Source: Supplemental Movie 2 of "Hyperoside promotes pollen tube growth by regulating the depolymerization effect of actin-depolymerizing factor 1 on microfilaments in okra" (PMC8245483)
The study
The authors ask whether hyperoside, a flavonol glycoside found in okra flowers, affects actin microfilaments, and whether this bears on pollen germination and pollen tube growth. They use leaf cells of Nicotiana benthamiana as a test system for watching microfilaments in living cells.

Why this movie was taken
It is one of three matching recordings: untreated leaf, leaf given buffer solution only, and leaf given buffer with 0.1 mM hyperoside. This one is the buffer-only leaf. The cells transiently express Lifeact-GFP, which labels filamentous actin (green). Single panel, laser confocal microscope, 57 frames. The caption gives 10 min in all; no clock is printed and the frame interval is not stated (about 10 to 11 s if the frames are evenly spaced). The results say the solution was sprayed, while the methods describe soaking leaf pieces for 5 min in hyperoside, so the delay between treatment and first frame is unsure. Scale bar 50 µm.

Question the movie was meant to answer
What happens, if anything, to the actin filaments and their fluorescence over 10 min in leaf cells given buffer alone?

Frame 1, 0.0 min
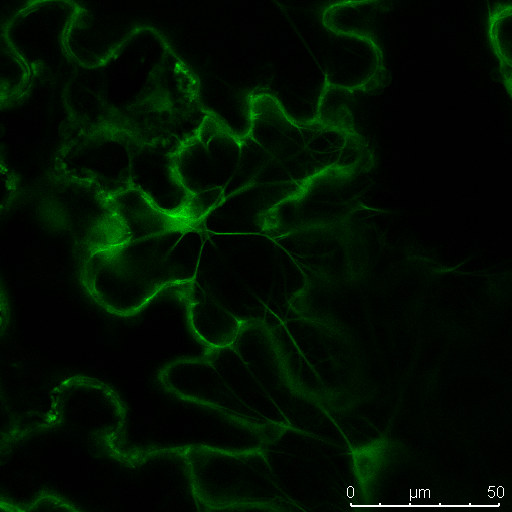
These are leaf epidermal pavement cells, interlocking like jigsaw pieces. In each one a large vacuole presses the cytoplasm into a thin layer against the lobed wall, and narrow cytoplasmic strands cross the vacuole. Actin filaments, bundled by crosslinking proteins, run through both. In plant cells generally, myosin XI motors haul organelles along these bundles, driving streaming and helping to position the nucleus, while single filaments grow and are severed within seconds to minutes. Lifeact-GFP binds filamentous actin reversibly, so sharp lines report bundles and haze is probably unbound probe in cytoplasm.

The buffer-only leaf tests how much of any change comes from wetting, handling, time and laser exposure rather than from hyperoside.

At the start, the network in the central cell is intact: taut transvacuolar strands radiate from a bright cytoplasmic mass, probably around the nucleus, and anchor in the cortical layer at the lobes. Finer bundles fan out where the optical section grazes the cell cortex. The neighbour toward the upper left looks different, with clumpy, granular signal and few clear filaments; it may be stressed, or its cytoplasm may be packed with organelles. Dark areas are vacuoles, out-of-plane regions, or cells with little probe, since transient expression is patchy. One frame cannot show dynamics or any effect of buffer.

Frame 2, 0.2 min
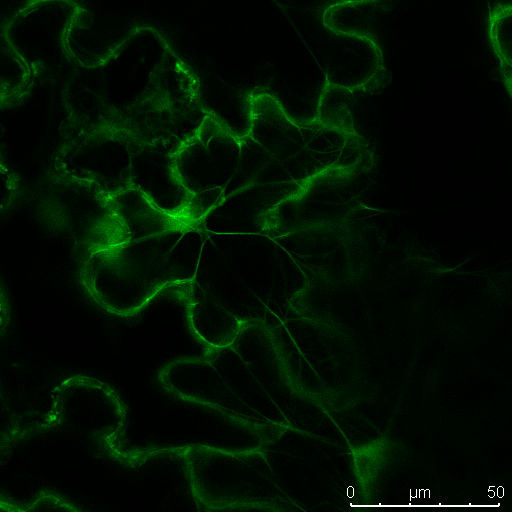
Over roughly ten seconds, the bundled actin scaffold holds its shape. In the central cell the transvacuolar strands keep the same paths and anchor points, and the cytoplasmic mass they radiate from stays put, so they remain taut and continuous. Crosslinked bundles are expected to outlast the single filaments within them, which can turn over without altering the bundle's outline.

The cytoplasm around this scaffold shifts very little. Only the granular texture in the upper-left neighbour is subtly rearranged; streaming or passing organelles could do this, but so could a slight focus shift. Organelles in N. benthamiana leaf cells average about 0.6 to 3 µm per second (PMC4591342), which would carry one roughly 6 to 30 µm between frames, too far to track here.

Lifeact-GFP brightens by about 3% across the field. The untreated leaf of the same study brightens by 2% at the same step, so this probably comes from the start of imaging rather than from buffer or new actin.

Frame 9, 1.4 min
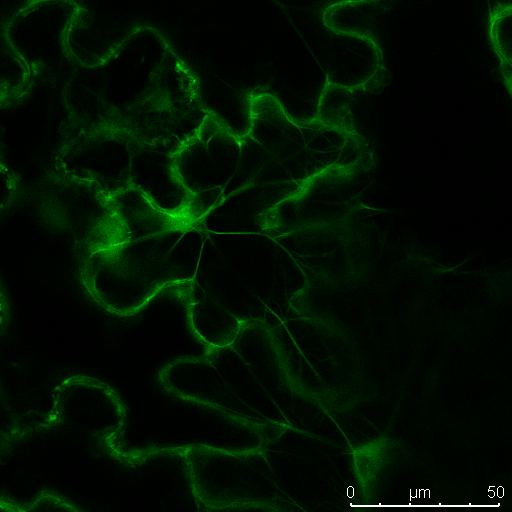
The bundled actin scaffold holds for another 70 seconds or so. In the central cell the transvacuolar strands keep their junctions, curves and anchor points in the lobes, and the cytoplasmic mass they meet at stays put. In leaf epidermis generally, actin bundles are expected to keep remodelling and organelles to stream along them, so this network is unusually still; the untreated leaf of the same study is about as still, so buffer is not needed to explain it. Extensive crosslinking could, as could weak streaming or Lifeact-GFP itself, since overexpressed Lifeact may stabilize filaments (PMC5368923); the frames cannot separate these.

One slow change has begun. In the rounded lobe between the granular neighbour and the fine upper-right array, the rim of cytoplasm and actin along the wall brightens by about 8%, so material is probably gathering there. The granular neighbour has not visibly deteriorated.

Lifeact-GFP across the field is unchanged, and bundles neither fragment nor thicken, so buffer and imaging have not visibly disturbed the bundles so far.

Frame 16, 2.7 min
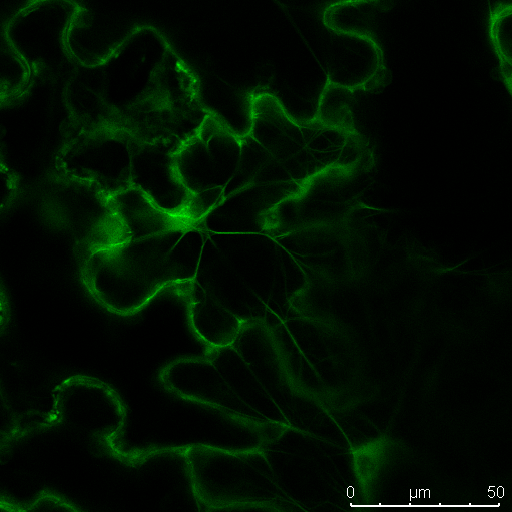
The bundled actin scaffold keeps its layout for another 80 seconds. In the central cell the long transvacuolar strands hold their paths and wall anchors, and none snaps, merges or visibly slides. Continued crosslinking probably holds them, although filaments could still be replaced inside a bundle without changing its outline.

The cytoplasm below the central cell is less fixed. Where strands meet there, the upper margin of a neighbour's cytoplasmic band creeps toward a thin bundle lying beside it, narrowing the dark gap between them. Slow spreading of cytoplasm along actin would produce this; a gradual focus change could contribute. In the wedge-shaped mass at the lower right, where long strands converge, a dark oval a few micrometres across has been present since the first frame and looks the same. It is probably a settled organelle that excludes the probe, or a pocket of vacuole.

Lifeact-GFP falls by only about 1% across the field, in strands and diffuse cytoplasm alike, as mild bleaching or focus drift would do. Buffer has therefore not visibly disrupted the network.

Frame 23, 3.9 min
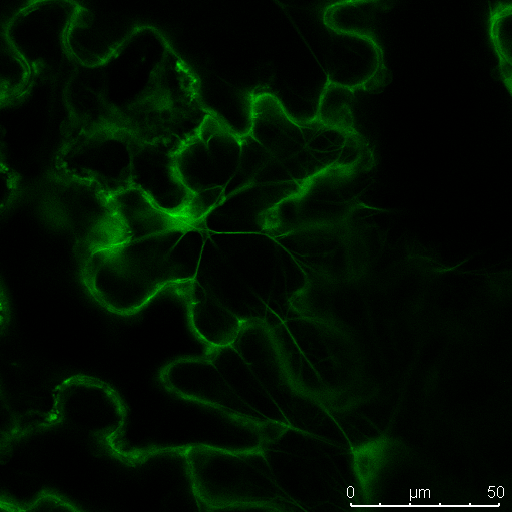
The bundled actin scaffold persists for another 70 seconds, now nearly four minutes in. In the central cell the transvacuolar strands still run from the same cytoplasmic mass to the same wall anchors. Even the small swelling where strands branch beside that mass stays in place, so it is more likely a fixed junction of cytoplasm than a travelling organelle.

Slow remodelling continues outside the long strands. Below the central cell, the pocket where strands meet becomes hollow, its interior darkening relative to its lower rim, and the cytoplasmic band beside it now nearly touches the neighbouring thin bundle. A vacuolar fold pushing into the cytoplasm could explain both. In the rounded lobe between the granular neighbour and the fine array, the rim brightens by another 6%. Thin bundles in the upper-right lobe are subtly redrawn; they have few filaments, so turnover or sliding could alter them first, though slight defocus would also.

The dark oval in the lower-right wedge persists, which favours a settled structure. Lifeact-GFP across the field is 2 to 3% dimmer, with no thick strand broken, so buffer still causes no evident actin loss.

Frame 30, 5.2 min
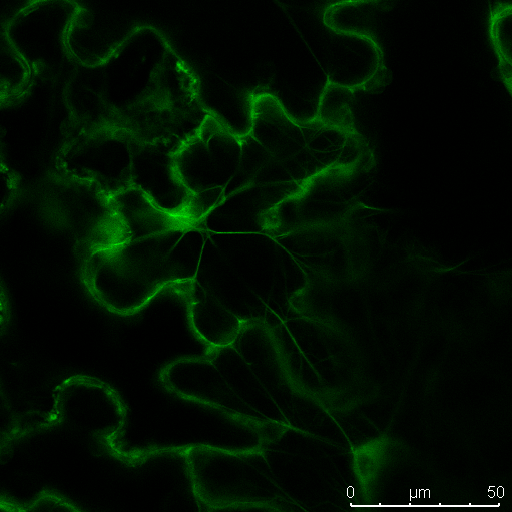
The long actin strands remain essentially unchanged for another 80 seconds, so at about the halfway point the buffer-only cell still has its full set of thick bundles. In the central cell the transvacuolar strands keep their junctions, including the small swelling at the branch point, and none breaks, slides or merges.

The cytoplasm is being redistributed around them. Below the central cell, the cytoplasmic band has met the thin bundle beside it, so that the two form one margin, while the pocket where strands meet stays hollow. In the rounded lobe between the granular neighbour and the fine array, the rim along the wall brightens by another 8%, about a quarter above its level at 0.2 min. Cytoplasm and actin are probably gathering there; a slow tilt of the tissue could add to it. The fine bundles in the upper-right lobe survive without becoming sparser, and the dark oval in the lower-right wedge is unchanged.

Lifeact-GFP across the field recovers to within 2% of its level at 0.2 min, so the dip at 3.9 min was reversible, probably a small focus or laser change rather than bleaching or actin loss.

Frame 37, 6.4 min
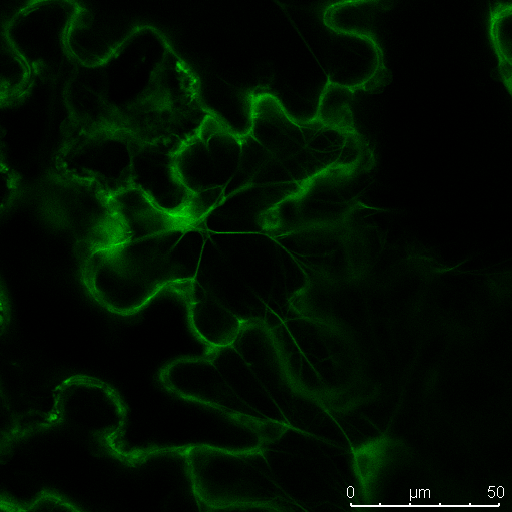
The thick actin bundles remain stable through another 70 seconds of buffer exposure. In the central cell, the transvacuolar strands stay taut between the same cytoplasmic mass and wall anchors, and the swelling at their branch point has not travelled. This persistence fits a strongly crosslinked, evenly tensioned scaffold, although it cannot show whether filaments inside the bundles are being replaced.

The slow gathering in the rounded lobe between the granular neighbour and the fine array continues: its rim brightens by about 7% and now thickens inward, while the outer contour along the wall stays put. Cytoplasm with its actin therefore probably accumulates against the wall as the vacuole yields space. Below the central cell, the merged band and bundle move a fraction of a micrometre further from the pocket. The dark oval in the lower-right wedge is unchanged.

Lifeact-GFP across the field dims by about 4%, in strands as well as diffuse cytoplasm, and the fine strand above the central mass is fainter but traceable. With every bundle still in place, bleaching or focus drift is likelier than actin loss, and no buffer-induced disruption is visible.

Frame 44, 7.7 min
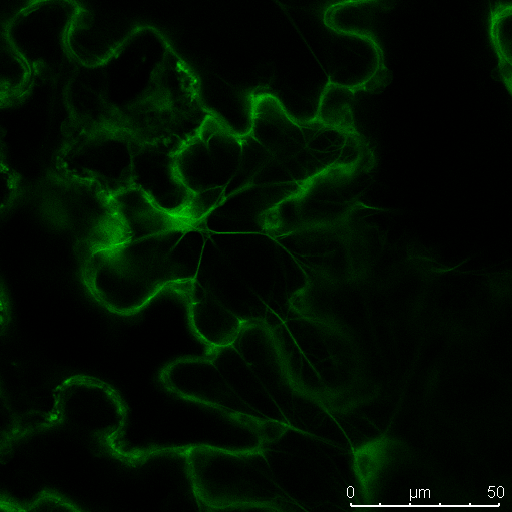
The thick actin bundles still hold the same architecture nearly eight minutes into the recording. In the central cell the transvacuolar strands keep their paths, wall anchors and branch-point swelling throughout this interval, with no break, merger or lasting slide. Crosslinking and balanced tension probably maintain them, while any filament exchange inside the bundles stays hidden.

Cytoplasm continues to shift slowly around this scaffold. The rim in the rounded lobe between the granular neighbour and the fine array brightens by another 6%, against the trend of the field. Below the central cell, dark spaces now separate the merged band and bundle from the rest of the cytoplasm. Where the curved strand from the central hub reaches the cell's right side, the cytoplasm outlines a rounder pocket; an organelle or vacuolar fold pressing into it could do this, as could a slight focus change. The oval in the lower-right wedge stays as it was.

Lifeact-GFP across the field falls by a further 3%, to about 92% of its level at 0.2 min, and the fine bundles in the upper-right lobe remain. Buffer and repeated imaging still cause no visible actin disassembly.

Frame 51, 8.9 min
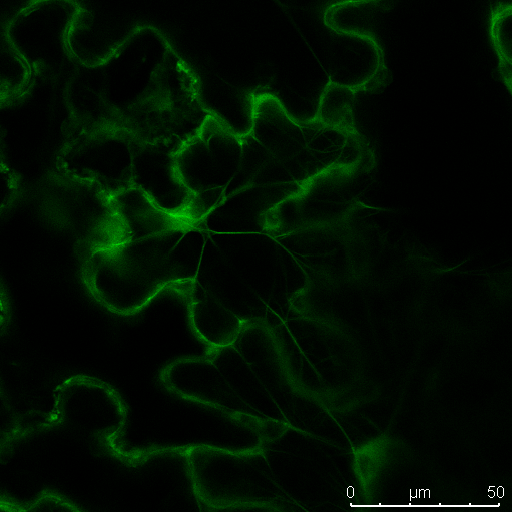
The thick actin bundles keep their layout for another 70 seconds, now almost nine minutes into the buffer-only recording. In the central cell, the transvacuolar strands still join the same hub to the same wall anchors, and the branch-point swelling has not travelled.

Movement stays slow and confined to cytoplasm and thin bundles around this scaffold. In the rounded lobe between the granular neighbour and the fine array, the rim brightens by another 8% and thickens to about 3 µm, so the gathering there is sustained rather than a brief fluctuation. Below the central cell, the merged band and bundle shift again, leaving a clearer hollow beside them. The rounded pocket at the end of the curved strand keeps its outline. At the tip of the lobe where the horizontal strand ends, a ring of Lifeact-GFP about 6 µm across persists with its darker interior; it may surround a plastid or other organelle that excludes the probe. The oval in the lower-right wedge also persists.

Lifeact-GFP shows no clear further loss across the field in this interval, so buffer and repeated imaging still cause no visible actin disassembly.

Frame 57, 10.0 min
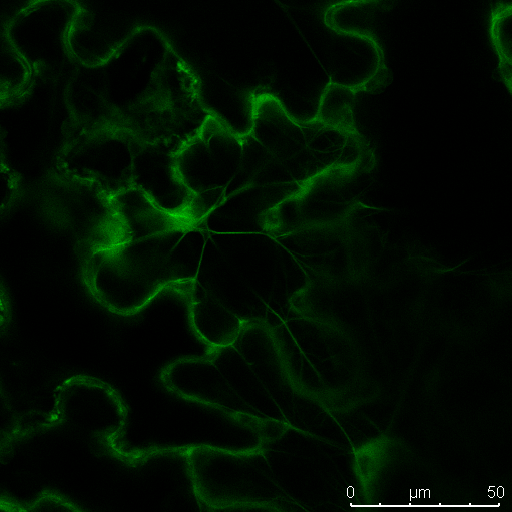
The thick actin bundles finish the ten minutes in the arrangement they started with. In the central cell the transvacuolar strands still link the hub to the same wall anchors, and the branch-point swelling has never travelled, which supports a fixed junction. Crosslinking and balanced tension probably preserve this layout, though filament exchange inside bundles would not show.

The ring at the lobe tip is still hollow, as a settled structure, probably an organelle, would be. The rim in the rounded lobe between the granular neighbour and the fine array ends about 60% brighter than at 0.2 min and about 1 µm thicker, while the margin of the band below the central cell has moved about 2 µm. The cytoplasm has thus rearranged slowly around a fixed scaffold.

Since 0.2 min, Lifeact-GFP has fallen about 11% across the field, most of it after 5.2 min, and the strands' contrast with their surroundings has fallen slightly more, about 15%. Because the untreated leaf also dims (about 7%, with 13% for strand contrast) and no strand disappears, bleaching and focus drift explain this better than disassembly. Buffer, handling and imaging therefore cause no visible network breakdown here, making this a usable baseline for the hyperoside leaf. One field cannot exclude variation between cells, or a buffer response completed before recording began.

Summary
In these leaf pavement cells, a large vacuole confines the cytoplasm to a thin layer along the lobed wall and to strands crossing the vacuole. Bundled actin, reported by Lifeact-GFP, runs through both. In plant cells generally, these bundles support the strands and serve as myosin XI tracks.

From 0 to 10 min, the central cell keeps its hub, wall anchors and long strands, with no visible break, merger or lasting slide. Crosslinking and balanced tension probably preserve this layout, while filament exchange inside bundles stays hidden. The fine array in the upper-right lobe survives with only subtle redrawing.

Cytoplasm around the scaffold rearranges slowly and in one direction. In the rounded lobe between the granular neighbour and the fine array, the rim along the wall brightens by about 60% after 0.2 min and thickens from about 2.3 to 3.3 µm. Below the central cell, the margin of a cytoplasmic band moves about 2 µm, meeting a thin bundle by about 5 min, and the pocket beside it becomes hollow. Slow cytoplasmic flow or vacuole reshaping would explain this; gradual focus change may contribute. The oval in the lower-right wedge and the ring at the lobe tip stay in place throughout.

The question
Under buffer alone, the thick actin bundles persist for 10 min. Lifeact-GFP falls about 11% across the field after 0.2 min, most of it after 5.2 min, and strand contrast falls about 15%. Matching strands and anchors at 0.0, 5.2 and 10.0 min show the persistence best. The untreated leaf of the same study dims by about 7%, with 13% for strand contrast, and keeps its network too, so bleaching and focus drift are likelier causes than buffer-induced disassembly.

The movie answers clearly for thick bundles in this field, but only partly overall. Fine filaments are near the detection limit, a single focal plane cannot separate actin loss from focus drift, and a response before the first frame would be missed. The movie supports the view that buffer, time and imaging do not by themselves break down the network here. It cannot show what hyperoside does; that needs the matching recording with the same settings, and replicate leaves.

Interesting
1. The transvacuolar strands are unusually still for leaf epidermis, and the untreated leaf is about as still. Organelles in N. benthamiana leaf cells average about 0.6 to 3 µm per second (PMC4591342), yet no moving body is clearly visible here. Heavy crosslinking, weak streaming or strong Lifeact-GFP expression could explain this; overexpressed Lifeact may stabilize filaments (PMC5368923). I am fairly sure of the stillness, unsure of the cause. Tests: track organelles at one-second intervals or faster, compare low and high expressors or another actin probe, and measure turnover by photobleaching recovery.

2. The rim in the rounded lobe gains Lifeact-GFP steadily while the rest of the field dims, so bleaching cannot explain it. Cytoplasm and actin may be gathering there, or the tissue may be tilting slowly through the focal plane. The gain is clear; its cause is a guess. Tests: z-stacks over time, a free cytosolic marker beside Lifeact, and a tonoplast marker.

3. The upper-left neighbour stays granular with few clear bundles throughout, beside a cell with a well-organised network. It may be stressed, organelle-packed or sectioned at another depth. The contrast is clear and present from the first frame, so this movie cannot link it to buffer. Tests: z-stacks, a viability dye and organelle markers, before and after wetting.

4. The ring about 6 µm across at the lobe tip, where the horizontal strand ends, keeps its place. Actin may hold a plastid or other organelle there. Its persistence is likely real; its identity is a guess. Tests: chlorophyll autofluorescence, a nuclear or tonoplast marker, and mild latrunculin treatment to see whether it is released.

